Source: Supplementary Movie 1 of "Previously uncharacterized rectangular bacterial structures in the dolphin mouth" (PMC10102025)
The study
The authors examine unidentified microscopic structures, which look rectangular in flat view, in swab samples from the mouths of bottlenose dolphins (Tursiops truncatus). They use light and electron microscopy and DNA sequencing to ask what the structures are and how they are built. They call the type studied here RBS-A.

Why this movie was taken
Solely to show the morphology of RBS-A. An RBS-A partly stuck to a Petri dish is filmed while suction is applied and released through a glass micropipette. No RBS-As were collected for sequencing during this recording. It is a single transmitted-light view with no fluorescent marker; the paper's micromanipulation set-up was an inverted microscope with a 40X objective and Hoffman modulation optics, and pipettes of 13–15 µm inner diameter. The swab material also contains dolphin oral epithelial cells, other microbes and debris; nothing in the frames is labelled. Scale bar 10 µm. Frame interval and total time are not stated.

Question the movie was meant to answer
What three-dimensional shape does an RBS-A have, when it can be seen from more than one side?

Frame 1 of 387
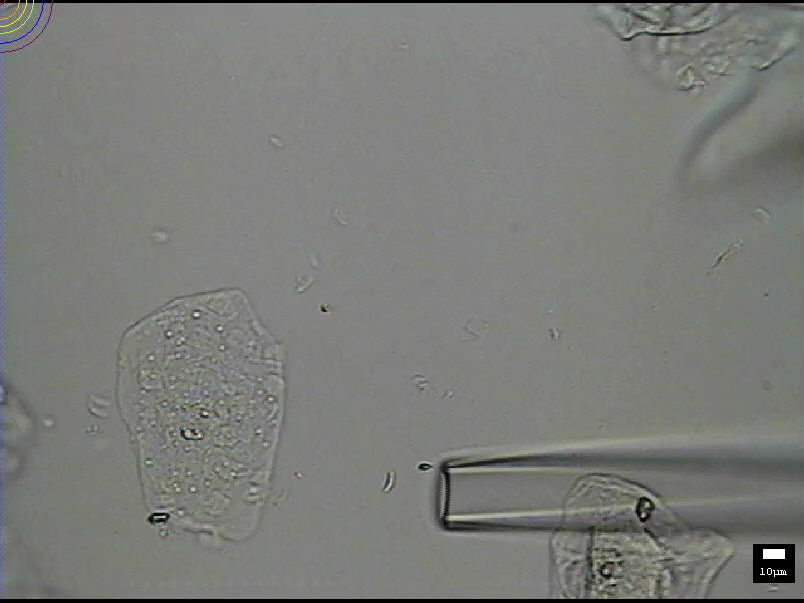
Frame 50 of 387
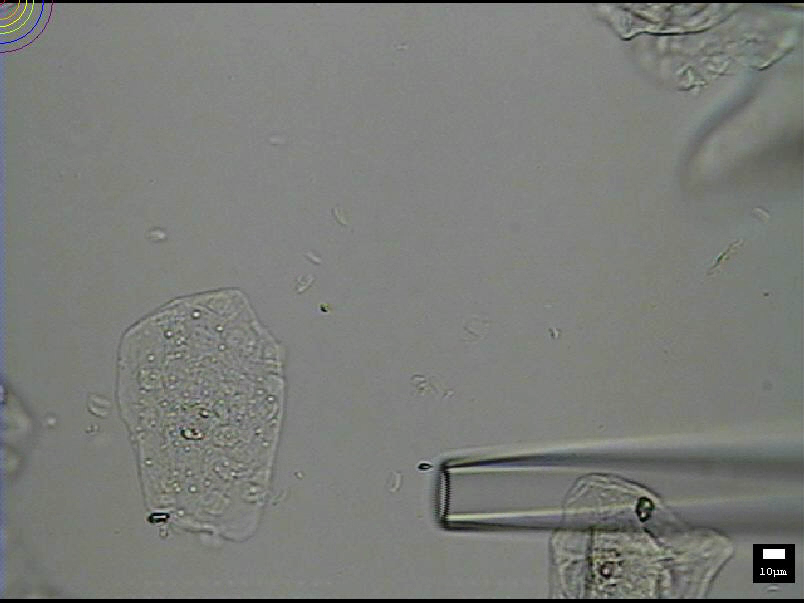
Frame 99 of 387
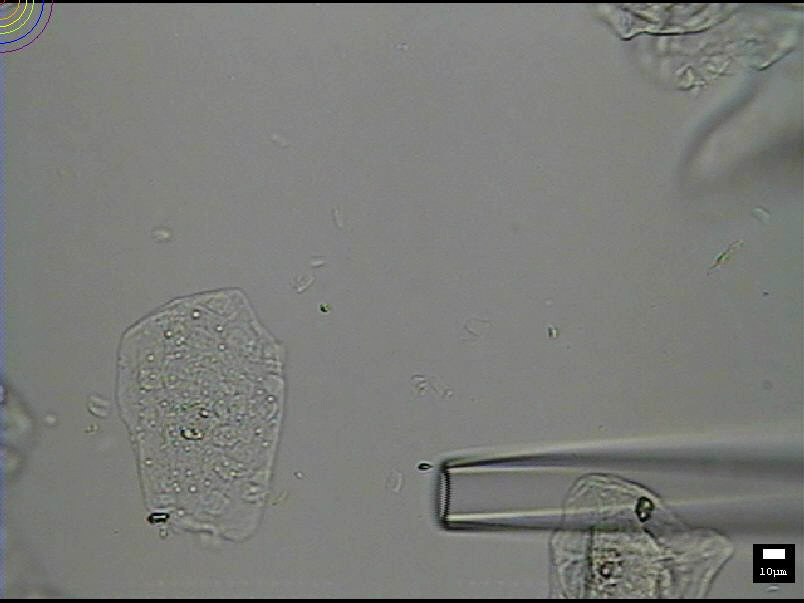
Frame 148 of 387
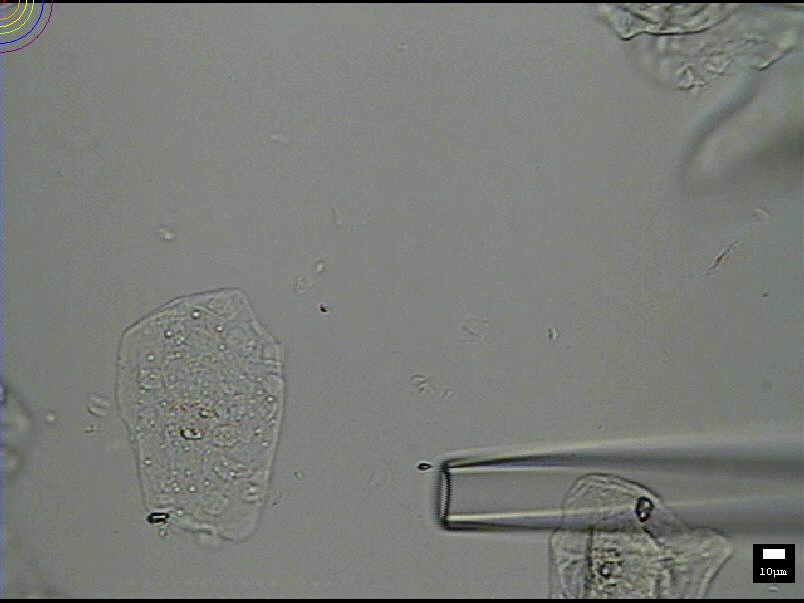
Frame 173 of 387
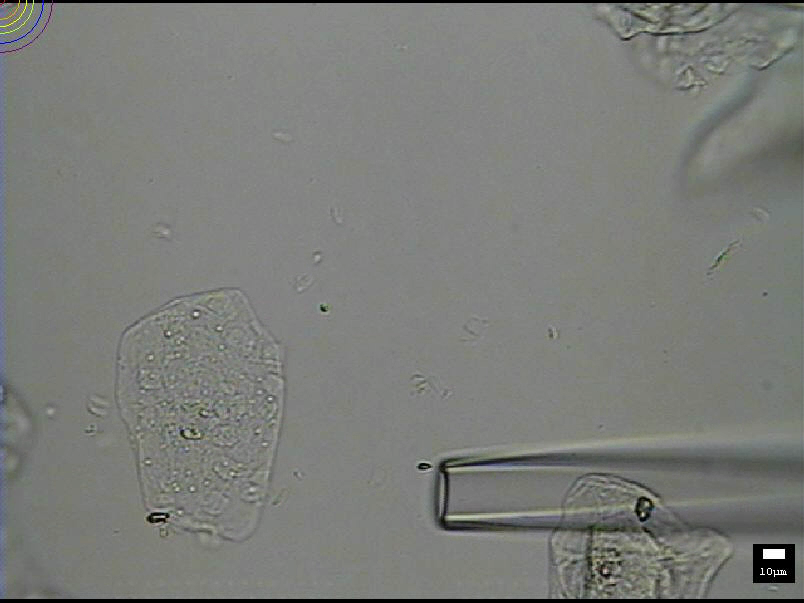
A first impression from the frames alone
One edge stays anchored through repeated flow reversals that carry nearby loose bodies away. Seen: the candidate flips repeatedly in both directions and its held margin does not shift, while two loose bodies are swept past toward the mouth at about frames 300-304. Inference: adhesion may be concentrated along one edge or end, which would imply a polar or edge-specific adhesive surface. Known from other work: Simonsiella, a multicellular oral bacterium, carries fimbriae on the face toward the epithelium. An edge hold would differ from that. A chance contact is equally possible for one example.

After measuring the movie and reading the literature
One dolphin-mouth bacterial sheet swings about a fixed margin
One rectangular bacterial sheet from a dolphin's mouth stays stuck to the dish by one side through four side-to-side swings, but a single example cannot show whether that side is specially sticky.

The claim that RBS-As have a special adhesive edge is untested here. It would need the held side scored in many RBS-As and electron microscopy of that side; this movie has one, and its segments cannot be resolved.

The anchoring itself is real. The dish is steady, a fixed cell staying within a pixel. The candidate, about 22 px across, shows a narrow high-contrast edge-on view and faint flat views on either side of one place. It changes side four times, near frames 143, 246, 323 and 366, and stays attached each time. In two of the four an edge-on view lies between the two sides; the other two are too fast to tell. The free margin swings about 47 px while the fitted held side stays within about 8 px. After frame 281 two of two tracked neighbours reverse in step; around the first two swaps a rod and a small body turn weakly and a third lags. Passive flow is the likely cause.

Some measurements go against the lead. The held margin does move: its edge-on position differs by 6 px, its apparent tilt by tens of degrees, and the body by about 6 px vertically. That suggests a small or compliant contact, though Hoffman shading makes angles soft. A mirror-image test for a hinge was inconclusive, with rigid motion fitting better in three of five pairs. The contrast with loose bodies is weak: two pass at about 292-303, but a rod had stayed about 280 frames before being swept off at 284-292, and other neighbours never leave.

The other two movies are cryoET and cannot repeat it. In Fig 1a, one pair at a cell margin has striations pointing at the cell and another probably does, but others lie flat or oblique. Appendages occur at segment tips and round the flank. The authors report that RBS-As stick to cells, abiotic surfaces and glass, so general stickiness with a chance contact is simplest (about 0.7).

The legend already says this RBS-A was partly stuck and fluttered. One-edge attachment is known in Alysiella filiformis, which stands on epithelium by a fimbriated pole; the lead compared only with Simonsiella. What is left as new is that the same side of one RBS-A holds through four swaps. The scale bar also disagrees with the stated pipette bore, so micrometre sizes need caution. Interest is low.

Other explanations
1. Pole-side adhesion: the margin of segment tips is specially adhesive, as in Alysiella. For: pilus-like bundles leave the segment tips (Figs 5-7). In Fig 1a, of 5 crops examined by eye, 1 pair at a cell margin has striations pointing at the cell and 1 more pair is probably so from its seam. Against: other RBSs lie flat on cells or at other angles; appendages in Fig 6c also run round the flank. Segments are not resolved in the movie. About 0.2.
2. Tether by debris. For: a dark dot appears at a lower corner in several states. Against: the dot is at x=367 in the left state and 394 in the right, so it moves with the body; no strand is seen, though a submicron strand would be invisible. About 0.05 to 0.1.
3. Free body sliding back and forth. Against: edge-on view between sides in 2 of 4 swaps, held side within 8 px. Under 0.03.
4. Active bending or motility. Against: after frame 281 flips follow the neighbours' reversals; weaker before. Under 0.03.

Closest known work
Nearest opened: PMC9395523 (passages). Alysiella filiformis stands as upright palisades with one proximal pole on oral epithelium and fimbriae at that pole; Simonsiella and Conchiformibius attach by both poles, with fimbriae on the proximal side. Same: a sheet of longitudinally dividing oral bacteria held by one edge. Differs: natural host, many filaments and staining, against one RBS-A on a dish.
PMC10102025 (source, passages opened): same object; partly stuck and fluttering is stated; held side and polarity not analysed.
PMC8760462 (passages): Ca. Thiosymbion cuboideus has fimbriae only at the host-attached pole; different organism and host.
PMC3683016 (abstract only): pili extend while attached E. coli resist flow.
Left as new: only that in this one RBS-A the same side holds through four swaps, perhaps with swivel.

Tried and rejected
Reflection versus rigid-motion matching of left and right views did not favour a hinge: correlations 0.56-0.80 (mirror) against 0.61-0.75 (rigid), with rigid better in 3 of 5 pairs and mirror in 2 of 5, and four of five mirror fits at the search limit. It neither supports nor excludes the hinge. The corner dot fits mirroring or translation. The per-frame right-margin trace is noisy when the body is flat, so segment averages are used. Combing in fast frames is interlacing. Striation directions in Fig 1a were judged by eye at low resolution.

